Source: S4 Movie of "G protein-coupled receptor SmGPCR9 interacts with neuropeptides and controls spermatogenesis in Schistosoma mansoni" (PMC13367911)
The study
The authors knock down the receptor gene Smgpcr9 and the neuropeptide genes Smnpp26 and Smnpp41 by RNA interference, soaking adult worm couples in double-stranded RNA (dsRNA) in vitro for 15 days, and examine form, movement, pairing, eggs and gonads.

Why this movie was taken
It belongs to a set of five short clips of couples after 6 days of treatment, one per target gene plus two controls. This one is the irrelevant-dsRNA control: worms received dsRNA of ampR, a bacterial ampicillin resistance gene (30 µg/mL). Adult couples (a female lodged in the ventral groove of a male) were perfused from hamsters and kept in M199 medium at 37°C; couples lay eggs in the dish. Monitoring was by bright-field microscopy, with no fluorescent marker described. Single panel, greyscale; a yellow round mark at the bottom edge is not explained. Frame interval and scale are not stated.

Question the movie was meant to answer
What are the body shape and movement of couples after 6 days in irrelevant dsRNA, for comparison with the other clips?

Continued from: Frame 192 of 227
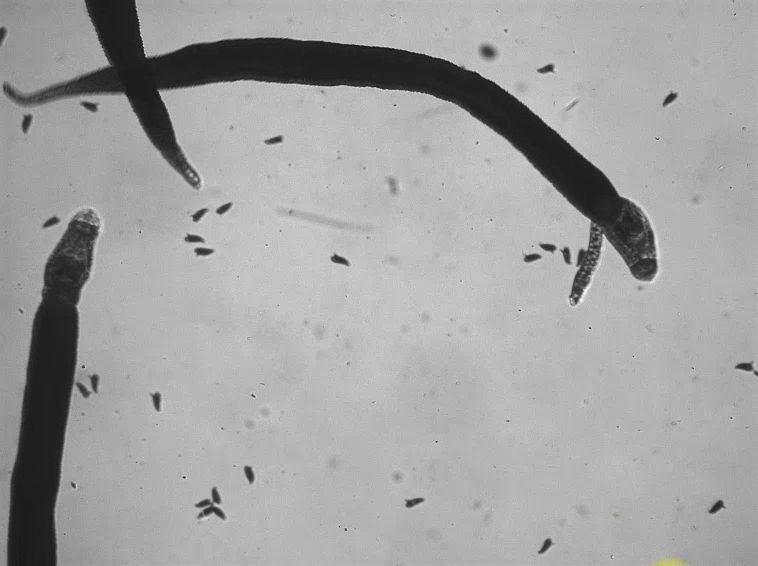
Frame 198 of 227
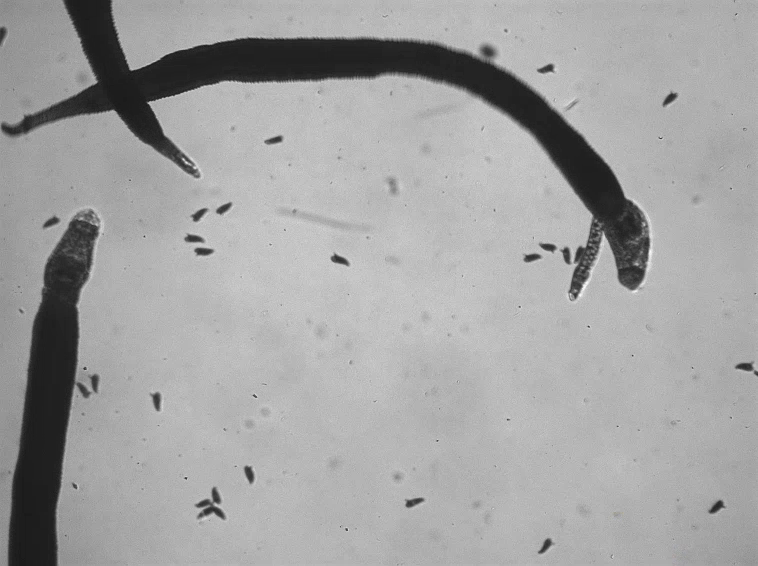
The paired male keeps deepening his arch, which now spreads mainly toward his head. His tail sweeps toward the female's side early, crossing two eggs, then slows. His front trunk bows steadily outward, then ends with a stroke fast enough to blur it, while his middle stays level. Longitudinal muscle on the female-side flank probably contracts first in mid-trunk and then further forward, so contraction can recruit regions nearer the head. His front trunk also narrows, as circular squeezing or a slight roll would produce.

His forebody keeps curling toward the female, carrying the oral sucker with it, so that sucker is not anchored. Her exposed front draws back only slightly, and the pair stays joined.

The third worm tilts further across him and bends near its slender tip, which draws back a little. Some of this may be the male's tail pushing it, but the local bend favours its own muscles. The second worm holds still, so vigorous and quiet states coexist in this control dish.

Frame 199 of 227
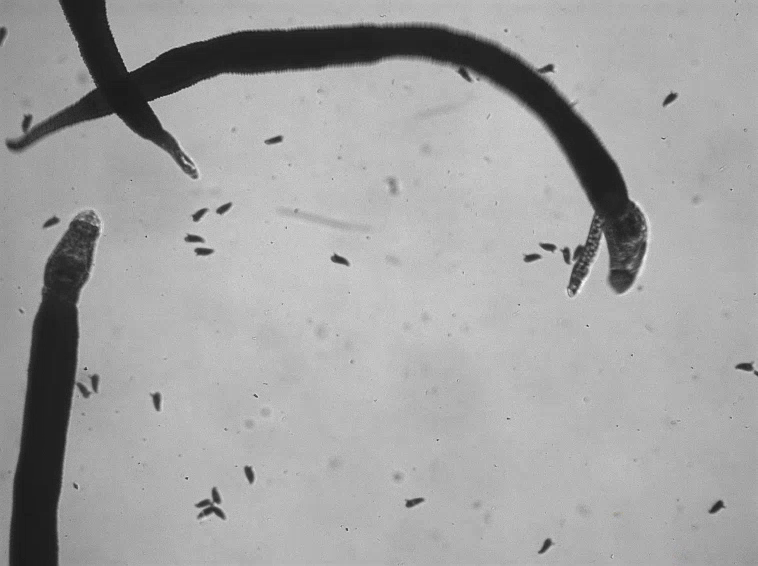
The paired male carries the fast stroke straight on within this single frame step, and the arch now deepens as a whole. His front trunk bows further from the female's side, uncovering one egg on its inner edge and pressing onto another on its outer edge, while his tail resumes its sweep toward her side and slips off a third egg. The blurred front-trunk edges show that this region is still moving quickly. With both ends curling toward her and the tail tip edging headward, longitudinal muscle along most of that flank is probably contracting together, so the build-up toward the head has merged into a single bend.

His forebody curls slightly further toward the female, its oral sucker still free. Her exposed front shifts only a little and stays lodged at its base, so the pair remains coupled. The third worm shifts only slightly at the crossing, and the second worm keeps its posture.

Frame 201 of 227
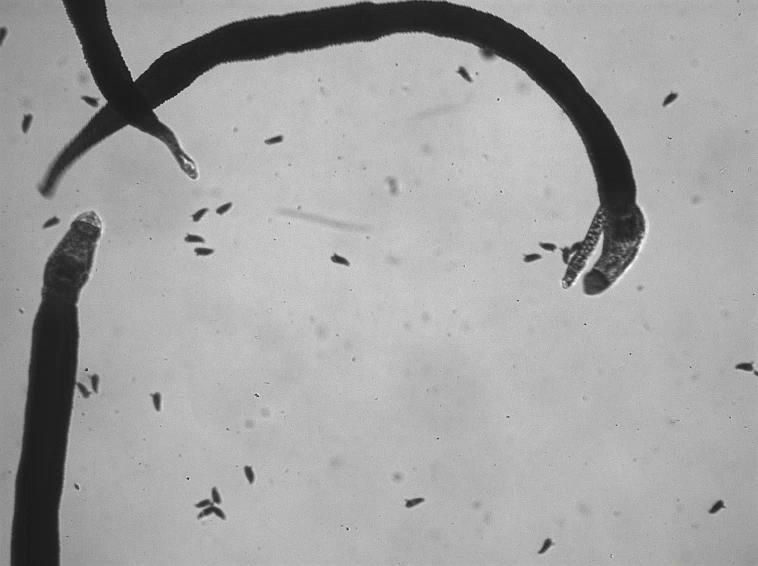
The paired male completes his fast bend as a near whole-body curl toward the female's side. Most of the change appears in the last step, but the frames are unevenly captured, so this need not be the fastest part. His front trunk pushes further out, hiding the egg on its outer edge. Its blur is now gone, so this region has probably slowed while his softer-edged tail is still sweeping. Longitudinal muscle along most of the female-side flank is probably shortened together. The hooked tail tip straightens during the sweep, consistent with separate control of the tip.

His head curls in too, swinging the unanchored oral sucker toward the female. Her exposed front tilts the same way, against the neighbouring eggs, while its base stays lodged, so the couple remains joined; his movement may carry her, or she may bend herself.

The third worm shifts with the male at their crossing and bends while its tip stays put, so he probably drags it. The second worm barely changes.

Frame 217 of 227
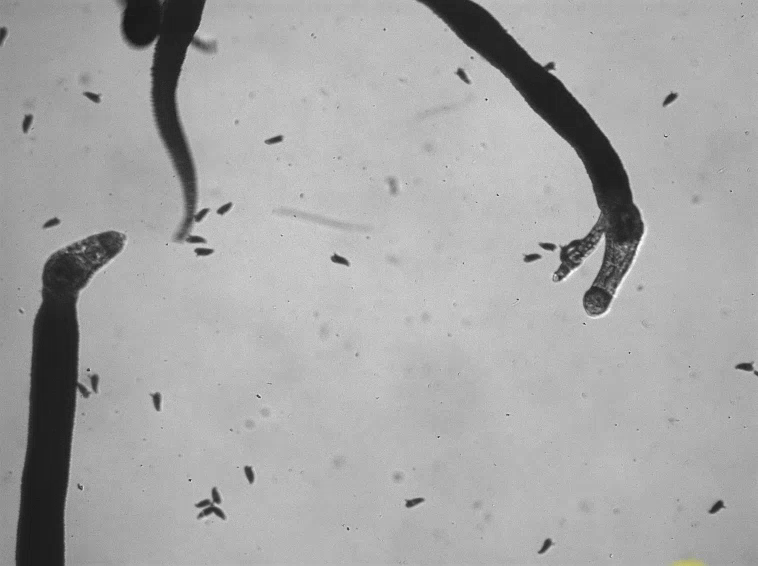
The paired male turns his broad arch into a tighter loop, probably by concentrating longitudinal contraction in his mid-trunk, now out of view. His front trunk straightens, uncovering the egg on its outer edge, and his forebody uncurls and lengthens behind a rounded oral sucker. His tail meanwhile sweeps toward his head.

On the way, the tail tip meets the second worm's oral sucker and stays there while the rest of the tail keeps moving. The tip deforms against the sucker, then pulls free in a blurred stroke, which suggests brief suction or snagging. The second worm's forebody bends after the departing tail and goes on bending once contact ends, so its own muscles are probably acting, perhaps in response to touch.

The third worm is folded sharply around the male at their crossing and carried away with him; its own withdrawal may contribute. The female's front swings away from the male's head but stays lodged, so the pair remains joined.

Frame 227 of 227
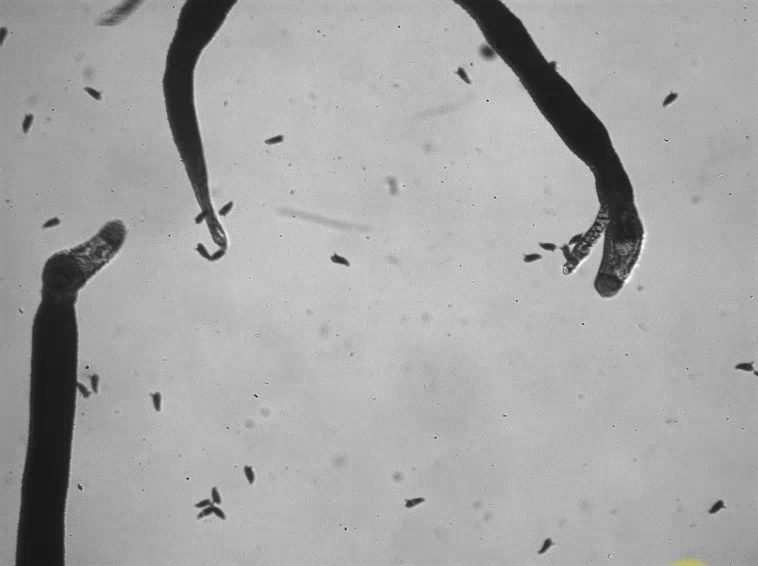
The paired male's fast tail sweep has given way to a slower stretch. His tail swings a little further from the second worm, then settles as its end draws out thin and translucent, probably as flank tension eases and circular muscle squeezes it longer. The tip pushes two eggs into a V, so it moves them by contact as well as by flow. His front trunk draws inward enough to uncover a dark, out-of-focus round body that had been hidden behind it, so this is not something newly shed.

Late on, his forebody thickens and retracts its oral sucker, probably by longitudinal contraction. The female's front swings toward his head, exposing neighbouring eggs, and stays lodged. The second worm's oral sucker changes from cone to rounded tip as its head turns away from the tail, well after contact ended. The third worm's tip slips back behind the male and its fold leaves view; a blurred worm end then appears on the side it came from, so it has probably pulled free of him.

The clip's baseline is thus muscular, locally controlled bending, stretching and shortening, with quiet spells, and a visible pair that stays coupled throughout.

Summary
Schistosomes move by working body-wall muscle against fluid-filled tissue: longitudinal muscle shortens or bends the body, and circular muscle lengthens it. The muscle actions named here are inferred from shape. Times are frame numbers, because the frame interval is not stated; about 15% of the frames repeat the one before, so the size of a single step does not give a speed.

The visible male begins extended, with the presumed female's front protruding from his canal (frame 1). He makes a shallow S (69–72). That bend then splits: one part moves toward his shoulder, his mid-trunk straightens, and a separate arch builds in his hind trunk (72–101). He partly relaxes and bends again (108–138). A fast stroke by 192 grows into a near whole-body curl by 201 and a tighter loop by 217, before his tail stretches out (227). His forebody lengthens and shortens separately. The female's front swings or is carried with him but stays lodged in every frame examined.

The second worm is often quiet, but reaches (138–162), shortens (162–180) and turns its head after touching the male's tail (201–227). The third worm lies across the male's tail at first, sweeps out of view (20–49), probably returns beside him (69–72) and passes across him (95–108). It slides further over (138–180), is folded and carried by him (201–217), and probably pulls free (217–227).

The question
After six days in ampR dsRNA, the visible couple is elongated and joined, with a smooth overall contour. The male's local pinches and bulges come and go (129, 137, 162), so they are probably passing contractions rather than fixed deformities. He bends, stretches and shortens, mixing slow changes with strokes fast enough to blur (69–101, 129–138, 192–217). Quiet spells also occur, as in the second worm (198–201).

In the companion untreated clip the worms are likewise long and flex into open curves, which gives no sign that ampR dsRNA changed their form. In the Smnpp26 clip, by contrast, the couple spends much of the time in a tight curl or coil. The ampR male reaches a strong arch only briefly and stretches out again. Worms in the Smgpcr9 and Smnpp41 clips are mostly extended or gently curved in the frames sampled.

The movie answers the question partly. Form, mobility and pairing are clear for one couple; the female's trunk is hidden, the other worms are cropped and their pairing is unknown. With one clip per treatment and no stated time or length scale, normal rate, body size and subtle effects cannot be judged.

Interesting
First, one bend split into a part that moved toward the shoulder and an arch in the hind trunk (72–101), while a later bend began in mid-trunk and spread mainly toward the head (188–201). Two opposite curves also coexisted at 69–71. This could mean separately controlled body regions rather than one fixed wave. I am fairly sure of the shapes, less of the control. Midline curvature tracking with a known frame interval, across many couples and after knockdown, would test it.

Second, the second worm's oral sucker held the male's tail tip briefly, and its forebody kept turning after release (201–227). This could be a touch response with suction. I have low confidence, since it happened once and this worm also turns spontaneously. Repeated probe touches compared with untouched periods would test it.

Third, the female stayed lodged through fast bends, and her exposed front shortened by roughly a seventh during a slower one (95–101). The male's grip may hold her passively, or she may adjust actively. Her retention is clear; the mechanism is a guess. Side-view imaging, or relaxing each sex separately before pairing, could distinguish these.

